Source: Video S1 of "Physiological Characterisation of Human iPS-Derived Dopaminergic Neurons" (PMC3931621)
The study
The authors reprogram normal human dermal fibroblasts into induced pluripotent stem cells, differentiate these into cultures containing midbrain dopaminergic neurons, and examine the physiology of the cultures as they mature, using electrophysiology and calcium imaging.

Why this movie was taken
It belongs to a series recording calcium at different ages of the cultures; this one is from mature cultures (more than 8 weeks of differentiation). Live neurons were loaded with the calcium dye Fluo-4 AM (shown in grey, brighter when calcium rises) and filmed by widefield fluorescence with an EMCCD camera at 37°C. No stimulus is mentioned for this movie. It is a single 128 by 128 pixel view with no labels, clock or scale bar. The methods give 100 frames per second, but the file contains many repeated frames, so its real time scale is unsure. The cultures are mixed, and the neurons filmed are not individually identified as dopaminergic; which of the two cell lines is shown is not stated.

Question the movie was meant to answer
Does calcium change over time in unstimulated mature neurons, and if so, in which parts of the cells and with what time pattern?

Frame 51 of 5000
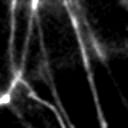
These human iPS-derived neurons, more than eight weeks into differentiation, have built a network of long, nearly parallel processes, and the question is whether calcium moves through it without a stimulus. A rounded, saturated body, probably part of a soma, gives off or meets a process that reaches a junction where several neurites branch or simply cross. Local thickenings along the neurites may be varicosities, branch points or overlaps; axons and dendrites cannot be told apart here.

Neurons generally hold cytosolic calcium near 100 nM by pumping it out or into stores. Depolarisation opens voltage-gated channels, and calcium entering down its steep gradient binds Fluo-4. Midbrain dopaminergic neurons in brain slices often pace themselves, with L-type channels contributing to calcium oscillations, whereas synaptic input or store release could also drive spontaneous rises. Whether these cells are dopaminergic is unknown.

For now, the neurites carry enough dye and calcium to be visible along their length, which suggests esterases in living cells have trapped the indicator. The soma-like body's brightness need not mean high calcium: its thickness holds more dye, and saturation could hide further rises. One frame gives no baseline, so activity must be judged from changes within each compartment.

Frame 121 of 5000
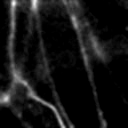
Calcium is falling in several neurite paths while it rises in another, so these unstimulated neurons are active and not all in step. The soma-like body fades from saturation to grey, and its process to the junction and the slanting neurite lose more than half their signal. The long neurite farther away falls by almost half along its shaft over the same frames. The neurite between and the blurred structure lose only about a quarter, so bleaching or early lamp settling could explain part of the loss, but not most of it. We probably joined transients already decaying, as plasma-membrane pumps, sodium–calcium exchange and uptake into stores clear the ion.

The leftmost neurite and the branch leaving the junction on the far side fall by about a quarter to a third until frame 91, then brighten together by 109–118. Bleaching cannot explain that rise. Firing that opens voltage-gated channels along the membrane is a likely cause, though no direction of spread is resolved.

Because the two paths change oppositely through the junction, it now looks more like two neurites crossing than one cell branching. The long neurite decays together with the body, so those two may have been active together just before the recording began.

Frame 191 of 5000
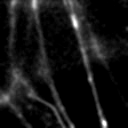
The long neurite farther from the junction now has a transient of its own. It is quiet until about frame 156, then by 168 calcium has risen along its whole visible length, with no travelling front resolved. An action potential or burst opening voltage-gated channels along the membrane fits better than calcium diffusing from one end, though the uncertain time scale limits that argument.

The rise is strongest in discrete swellings. Two reach saturation, and a third, barely distinct before, stands out from the shaft. More dye in a thicker segment would not by itself explain this larger relative rise, so these are probably varicosities with more calcium entry or release, although out-of-focus light may mute changes in the thin shaft. Whether they are presynaptic is unknown. They fade slowly by 191, giving a fast rise and slower clearance.

Meanwhile the leftmost neurite and its branch beyond the junction steadily lose their earlier signal, and the soma-like body dims further. The neurite between stays nearly steady, so the activity is staggered among neurites and is not a field-wide brightness change.

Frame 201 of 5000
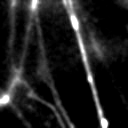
The soma-like body, its process to the junction, the slanting neurite beyond and the long neurite now all rise within the same ten frames. In the long neurite, this second rise is strong by frame 199 and starts before the first has cleared, so calcium adds to what remained. The shaft now joins the swellings near saturation, gaining more than twice what it gained the first time.

The extra shaft signal need not come from the same fibre. Toward the neurite's near end it is centred slightly closer to the slanting neurite than the first transient was, so a second strand lying alongside may have fired. A larger or longer burst opening more voltage-gated channels in one fibre is the alternative, and saturation makes the choice hard here.

The body and slanting neurite faded together before and now recover together, while the leftmost neurite and the branch beyond the junction show no comparable rise. This strengthens the view that two neurites cross there. The soma-like body evidently has repeated transients.

The near-coincidence could reflect shared synaptic input, a connection outside the view or chance. The long neurite's first transient came while the body was dimming, so any coupling does not act every time. Which rose first is not resolved.

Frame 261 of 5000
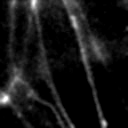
Both firing neurites are now recovering, but not together. Calcium in the long neurite is highest around frames 201–211 and is clearly falling by 221, while the soma-like body, its process to the junction and the slanting neurite stay high or peak at about 208–217 before they fall. The near-coincident rises therefore have offset peaks, which fits loosely shared input or chance better than tight coupling, although saturation blurs the exact peaks.

The long neurite's shaft dims most steeply until about 235, then more gradually, with no new rise. That is the shape expected when influx stops and pumps, exchangers and stores clear calcium; Fluo-4 itself probably slows the decay by buffering. The middle swelling blends back into the shaft, so its earlier prominence was mostly calcium, whereas the two larger swellings stay brighter, perhaps from more dye or slower clearance.

A blurred, out-of-focus structure beside the long neurite holds almost the same signal while its neighbour dims by half. Its glow is therefore not mainly stray light from the neurite, and it shows no clear calcium event of its own.

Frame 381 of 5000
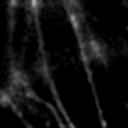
Both firing neurites return toward rest, and no clear new transient begins, so the bursts are separated by a quieter period. Calcium in the soma-like body falls steeply until about frame 321 and then more slowly, probably because pumps, exchangers and stores clear it more slowly as it nears baseline. Its process to the junction fades with it into the surrounding blur. The leftmost neurite also keeps losing the signal of its own earlier transient, by roughly a third. The neurite between and the body's other process end nearly where they began, so bleaching alone cannot explain the larger falls.

By frame 381 the body is only slightly brighter than nearby neurites. Calcium therefore made most of its earlier brightness, and my reading of it as a soma is weaker: a large varicosity or a neurite overlap is also possible. The process on its other side does not fade with it, so it may belong to another cell or be a compartment the transient did not enter.

The long neurite dims gradually, yet two swellings still outshine its shaft, which favours extra dye-filled volume there, with slow clearance still possible.

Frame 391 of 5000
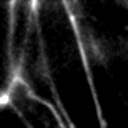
The quiet period ends in the most widespread activity so far, as calcium rises in both paths through the junction and in the long neurite by frame 388. The soma-like body saturates, its process, the slanting neurite and the branch beyond the junction brighten, and the leftmost neurite more than doubles its signal. Such a rapid rise fits a burst opening voltage-gated channels along the membranes.

The long neurite's rise is unlike its first one. It runs evenly along the shaft and barely favours the swellings, and toward the near edge it sits on the side facing the slanting neurite. This supports the idea of a second, smoother strand alongside the swelling-bearing one, firing here with the body. One fibre active to different degrees is less likely.

The neurite between and the blurred structure gain less than a quarter, so brighter illumination cannot explain the event. The body's other process gains little too, again suggesting a separate cell or compartment.

Both junction paths now rise together after earlier changing oppositely. Two crossing neurites with shared input, a chance coincidence, or a branching cell whose branches are not always invaded by spikes all remain possible.

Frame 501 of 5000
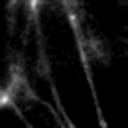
The widespread burst gives way to staggered recovery, interrupted by one smaller transient in only one of the two junction paths. The leftmost neurite dims from the start, while the branch beyond the junction stays bright until about frame 409 and then fades, as expected when influx stops and calcium is cleared. The soma-like body stays saturated to about 446 and dims by 464. By 478 the body and its process to the junction have brightened again, with a weaker rise in the slanting neurite, and they fall by 501.

During that rise the branch beyond the junction keeps losing calcium signal. This local event tips the balance back toward two crossing neurites, though spikes failing to invade one branch remain possible.

The long neurite stays high until about 428 and then dims, but its shaft also brightens again by about 470–480, in step with the body, while its swellings hardly change. The smoother strand in that neurite has thus joined the body's rise once more. It may be another branch of the same neuron or one closely coupled to it.

The neurite between is nearly steady until a modest late dimming, which could be focus. The body's other process does not join the transients, so it probably remains a separate cell or compartment.

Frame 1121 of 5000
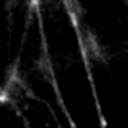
Three paths now show separate activity. The soma-like body, its process and the slanting neurite fire repeatedly, with rises near frames 532, 613, 750, 885, 940, 990 and 1060. Each rise is complete within about 20 frames and decays more slowly, as expected of voltage-gated influx followed by clearance through pumps, exchangers and stores. The leftmost neurite and the branch beyond the junction fire in none of these, which strongly favours two crossing neurites.

The long neurite now resolves into at least two strands. With each rise of the body, a smooth strand brightens evenly along its shaft. At about 645 and 1085, by contrast, the swellings approach or reach saturation while the body is level or falling. Near both ends the two patterns lie slightly side by side. The neurite between, which lies closer to the body, does not brighten with them, so stray light is not the cause. The smooth strand is probably another branch of the body's neuron, or a closely coupled partner, and the swelling-bearing strand another neuron's.

The body's other process does not follow these rises, still behaving as a separate cell or compartment. The body also begins to slide toward the edge of the view, so its later brightness will be harder to judge.

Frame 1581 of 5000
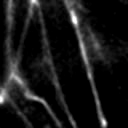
A fourth neurite joins the active ones: the neurite between brightens by about 60% along its visible length between frames 1153 and 1162, then fades over roughly 60 frames. The slanting neurite, the blurred structure and the long neurite do not rise then, so this is not a focus or illumination change. I had taken this neurite as steady, but it was probably only less active.

Calcium rises in the leftmost neurite and the far-side branch by about 1180 and decays until after 1300. They then stay quiet through several rises of the body and slanting neurite, including ones near 1369, 1414 and 1495. The body's dips and returns show repeated bursts and not unbroken influx. The smooth strand of the long neurite again rises with several of them.

The swelling-bearing strand fires near 1243 and 1423, with its swellings brightening most, and again at the end. By 1581 it and the leftmost path have begun to rise together. Voltage-gated entry with slower clearance would produce these sharp rises and longer tails.

The leftmost neurite and far branch have now paired in every clear transient, which strongly favours one crossing neurite. The body's other process looks clearer at 1428 but has no transient of its own.

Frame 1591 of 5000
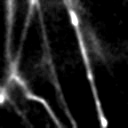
Calcium rises further within ten frames in the leftmost path and the swelling-bearing strand of the long neurite, giving a second widespread event. The leftmost neurite and the branch beyond the junction brighten strongly, while the soma-like body and slanting neurite add a smaller rise. The neurite between gains only slightly, so brighter illumination cannot explain the event.

The set of partners differs from that around frame 391. Then the body, the smooth strand and the leftmost path rose together and the swellings barely took part; now the swellings lead the long neurite's response. These joint rises therefore do not look like one fixed circuit event. With several neurites firing often, chance coincidence is a sufficient explanation, though occasional shared synaptic input is possible. No starting point is resolved.

In the long neurite, the two large swellings saturate more fully, the middle one stands out again, and a smaller one appears farther along the shaft. A burst probably opens voltage-gated channels, with more calcium entry or release at these sites, which are probably varicosities. The middle swelling's return supports the earlier view that calcium, not just thickness, makes it prominent.

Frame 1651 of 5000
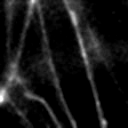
The widespread burst is ending, and calcium clears at different rates in different compartments. The leftmost neurite and the branch beyond the junction fade together from about frame 1612, again behaving as one path. The body's path does not simply decay: the slanting neurite and the process dip by 1621 and rise again at about 1630, with a faint rise in the long neurite's shaft. A further small burst, with fresh influx, probably sustains them, although saturation hides the body's own time course.

The neurite between and the body's other process hardly dim, so bleaching or weaker illumination cannot explain the losses elsewhere.

In the long neurite, the large swellings leave saturation and the middle one merges into the shaft, while the shaft dims less. The swellings had the larger calcium rise, and pumps, exchangers and stores now remove the excess. The shaft also contains the smooth strand, which is following the body's activity and so holds its signal up. The swellings' residual brightness may be extra dye volume.

The branch beyond the junction fades most just past the crossing. That stretch could be thinner and clear calcium faster, or it may be drifting out of focus.

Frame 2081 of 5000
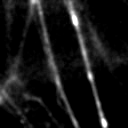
Calcium activity becomes staggered again, and at least four neurites take their turn. The leftmost neurite and far branch rise by frame 1747, hold a plateau to about 1790, begin to clear, then fire once more at about 1846 before fading. They pair both times while the slanting neurite changes little or only weakly. The soma-like body and slanting neurite have their own rises, clearest near 1837 and 1954.

The neurite between fires at about 1819, rising by more than a third along its visible length while the leftmost path, the blurred structure and the long neurite all dim. That pattern cannot be focus. An earlier sharpening of this neurite near 1700 could be focus.

The swelling-bearing strand bursts at about 1909 and again at 2080, saturating its upper and end swellings each time and bringing out the middle one. The slower signal near 1938 is the tail of the first burst. Voltage-gated entry at fixed varicosities, followed by clearance, still fits best. The body and the leftmost path do not rise with either burst, so the swelling strand can fire alone.

Fine processes beside the neurite between and near the body sharpen in later frames, which probably reflects changed focus. The body itself is sliding out at the edge of the view, so its lower signal need not mean less calcium.

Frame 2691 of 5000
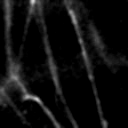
The neurons keep firing without a stimulus, separately more often than together. As the swelling-bearing strand clears its 2080 burst, the leftmost neurite and far branch rise strongly by frame 2116. The body's process and the slanting neurite rise with them, and decay and recover several times afterwards. At about 2251 the swelling strand fires together with the slanting neurite and process, while the leftmost path is still decaying. The pairings therefore change from event to event.

The neurite between has a large transient of its own at about 2350, rising by more than half while its neighbours stay level, so it belongs to another independently active neuron.

The swelling strand fires again at about 2584. Since 1086 its bursts have come about 155–180 frames apart, or about twice that, as if a rhythm sometimes skips a beat. Midbrain dopaminergic neurons in brain slices pace themselves without synaptic input (PMC10088984), but rhythm alone neither identifies such a cell nor rules out rhythmic input.

By 2691 the leftmost neurite and far branch carry a new transient through the junction while the slanting neurite is dim. This opposite behaviour is among the clearest evidence for two crossing neurites. Their delays after the swelling strand's bursts vary widely, so a fixed relay is unlikely.

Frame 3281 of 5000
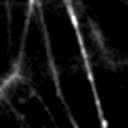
Four neurites keep firing in changing combinations, and by frame 3281 the state mirrors 2691: the slanting neurite and the body's process carry raised calcium while the leftmost neurite and far branch are quiet. Seeing both opposite states further supports two crossing neurites.

The leftmost path clears its transient and fires again at about 2872, 3070 and 3120; at 3070 the slanting neurite and process join in. The neurite between fires at about 2890. The slanting neurite, the process and the smooth strand rise together by about 3214 and stay raised.

The swelling-bearing strand bursts at about 2755, 2827, 2950, 3151 and 3281, each time brightest at its fixed swellings, as expected if voltage-gated entry or release is strongest at varicosities. The first of these keeps its earlier spacing, but the later ones are closer and uneven, so any rhythm is not fixed.

A short side twig appears at the bend of the far branch, first as a stub and by 2872 with a bulb at its tip. It lengthens as the bend shifts away while the bulb stays nearly in place. That looks more like a tether drawn out from an attachment point than a tip growing forward, though changing focus could help reveal it.

The soma-like body has largely slid out of view, which explains why it no longer saturates.

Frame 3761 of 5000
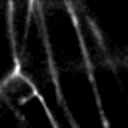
The two crossing paths swap roles again. The leftmost neurite and far branch stay quiet until about frame 3720, then carry a strong transient that steps up once more at 3763, while the slanting neurite's rises become modest. The junction itself saturates, probably because the active neurite overlaps or thickens there.

The side twig and its bulb brighten closely with the far branch, so they probably belong to that neuron. Voltage-gated influx may invade the twig, though calcium could also diffuse in. Its bulb has again kept nearly the same place while the bend moved away, which favours a drawn-out attachment; a bouton, a spine-like protrusion or a small growth tip remain possible.

The swelling-bearing strand is busy throughout. It rises again near 3304, bursts strongly at about 3394, and then has a run of smaller, closely spaced rises from about 3538 to 3720. A string of short bursts that arrive before calcium has cleared would produce this. The slanting neurite and process have their own rises near 3511, 3570 and 3673.

The leftmost path is silent after the large bursts at 3281 and 3394 but active soon after the weaker run, which further argues against a fixed relay.

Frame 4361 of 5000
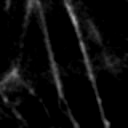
The leftmost neurite's neuron completes one transient and fires another before returning to its lowest signal. Calcium clears from the leftmost neurite and far branch by frames 3861–3961, rises again by 4060, steps up slightly at 4096, then fades through 4361. The side twig rises and falls with them both times, strengthening the case that it belongs to this neuron. The slanting neurite shows no clear rise at 4060, so this transient is not shared by both junction paths; it and the body's process have separate rises, clearest near 3880 and 4177.

The swelling-bearing strand bursts at about 3840, while the leftmost path is recovering, and again at 4096, on the plateau of the leftmost transient. It then stays quiet to the end of the interval. Firing together once and apart once argues against lockstep.

As signal falls, the far branch breaks into faint beads. Thicker spots probably hold more dye while thin stretches drop below detection; drift out of focus may add to this, and true beading from injury cannot be excluded.

The neurite between shows two strands toward its far end, so it is probably a bundle or a branching process.

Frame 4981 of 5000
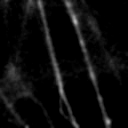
The leftmost neurite's neuron fires four more times, near frames 4420, 4609, 4654 and 4861, each time together with the far branch and in the last rises with less signal. The third rise starts before the second has cleared. The junction also blurs at 4774 and 4981, so focus probably exaggerates these falls. The far branch reappears as a continuous process, which makes injury beading unlikely. By 4420 the side twig, brightening with that branch, reaches across to the body's other process; contact or mere overlap cannot be told apart.

After a long quiet spell since about 4100, the swelling-bearing strand has one last strong transient. By 4879 its swellings saturate and its middle one reappears, then most of the calcium is cleared by 4981. A burst opening voltage-gated channels, with stronger calcium signals at fixed varicosities, still fits best.

The neurite between rises by about a fifth at 4915, as its neighbours are fading, which is probably a small transient of its own. The fine strand beside it curves back to meet it, favouring a bundle over a branch.

Overall, unstimulated calcium activity persists to the end: repeated and mostly staggered between neurites, with occasional joint bursts. Whether intrinsic pacing or synaptic input drives it remains unknown.

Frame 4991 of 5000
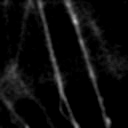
The neurons stay between transients, with no clear new calcium rise. The long neurite's two main swellings keep nearly the same modest signal, and its middle swelling remains merged into the shaft, so the burst seen at 4878 has not restarted. Most of its calcium had already been cleared. The remaining brightness of the swellings probably reflects extra dye volume, with some slowly clearing calcium still possible.

The hazy junction changes texture and the slanting neurite looks slightly clearer, but these differences appear between frames 4981 and 4983 as neighbouring neurites also shift slightly. A small movement or focus change therefore explains them better than firing. The leftmost neurite and far branch stay faint, as expected if calcium in that path is near its resting level, although blur could hide a weak rise. This short quiet stretch fits activity made of separate bursts, but cannot distinguish intrinsic pacing from synaptic drive.

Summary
Unstimulated neurites in this mature culture generate many separate calcium transients, and at least four independently active sources share the view. The soma-like body, its process to the junction, the slanting neurite and a smooth strand within the long neurite rise together again and again, more than 40 times. The swelling-bearing strand of the same long neurite bursts more than 20 times, including 172, 645, 1085, 1909, 2584, 3394 and 4879. The leftmost neurite and far branch fire as one crossing path, about 18 times. The neurite between fires least, clearly at 1162, 1819, 2350 and 2890. Rises usually complete within about 20 frames and decay more slowly, which fits firing that opens voltage-gated channels followed by clearance through pumps, exchangers and stores. Two wide events stand out, at 388 and near 1590, but with different partners. The body slides toward the edge and is largely out of view by about 2700, so its identity and late activity are unresolved. Saturation and focus changes limit estimates of size and timing.

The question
Yes, calcium changes over time without a stimulus. It changes along whole visible lengths of neurites, most strongly at fixed swellings of one strand, and in a soma-like body that may not be a soma. The pattern is repeated, brief transients, staggered between neurites. Joint rises between the leftmost path, the swelling strand and the body's path occur about as often as chance predicts, so the movie does not show that these neurites drive one another. The exception is the body's path and the smooth strand: 21 of 23 rises detected in the smooth strand apart from swelling bursts fall within 18 frames of a rise in the body's process, against about 8 expected by chance. Frames 172, 388, 613, 649, 1162, 1591, 2691, 3281, 3763 and 4879 show it best. Frequencies in seconds cannot be given because the time scale is unsure, and dopaminergic identity, pacemaking and synaptic drive remain untested.

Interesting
1. The long neurite is probably a bundle of at least two strands with different activity. One follows the body, the other carries the swellings, and they lie slightly side by side near both ends. I am confident of two patterns and moderately confident that the smooth strand is a branch of the body's neuron; close coupling is the alternative. Filling single cells with dye or paired recording would test this.

2. The swelling strand fires about every 155–180 frames, or about twice that, between 1086 and 2755, then irregularly. This could be pacing with skipped beats, or rhythmic input. The stretch was picked by eye and the whole record shows no significant period, so my confidence is low to moderate. Synaptic blockers, and L-type or sodium channel blockers, would separate these ideas.

3. The same swellings brighten most in every strong burst (172, 649, 1594, 2584, 4879). They could be presynaptic varicosities with concentrated calcium channels or stores. I am confident they recur; thickness, saturation and the overlapping smooth strand confound size. Ratiometric imaging, synapsin staining and channel or store blockers would test this.

4. Neurites move relative to one another. The slanting neurite and the neurite between separate near the edge by about 1100, and a twig lengthens from the far branch from about 2700 while its bulb stays nearly still. In cultured mouse olfactory neurons, axon zippering and unzippering reflect adhesion competing with tension (PMC5478281), which may apply here. I am confident of the movement, less so of its cause, since focus and substrate drift contribute. Membrane-labelled z-stacks, fixed landmarks and adhesion or myosin perturbation would test it.

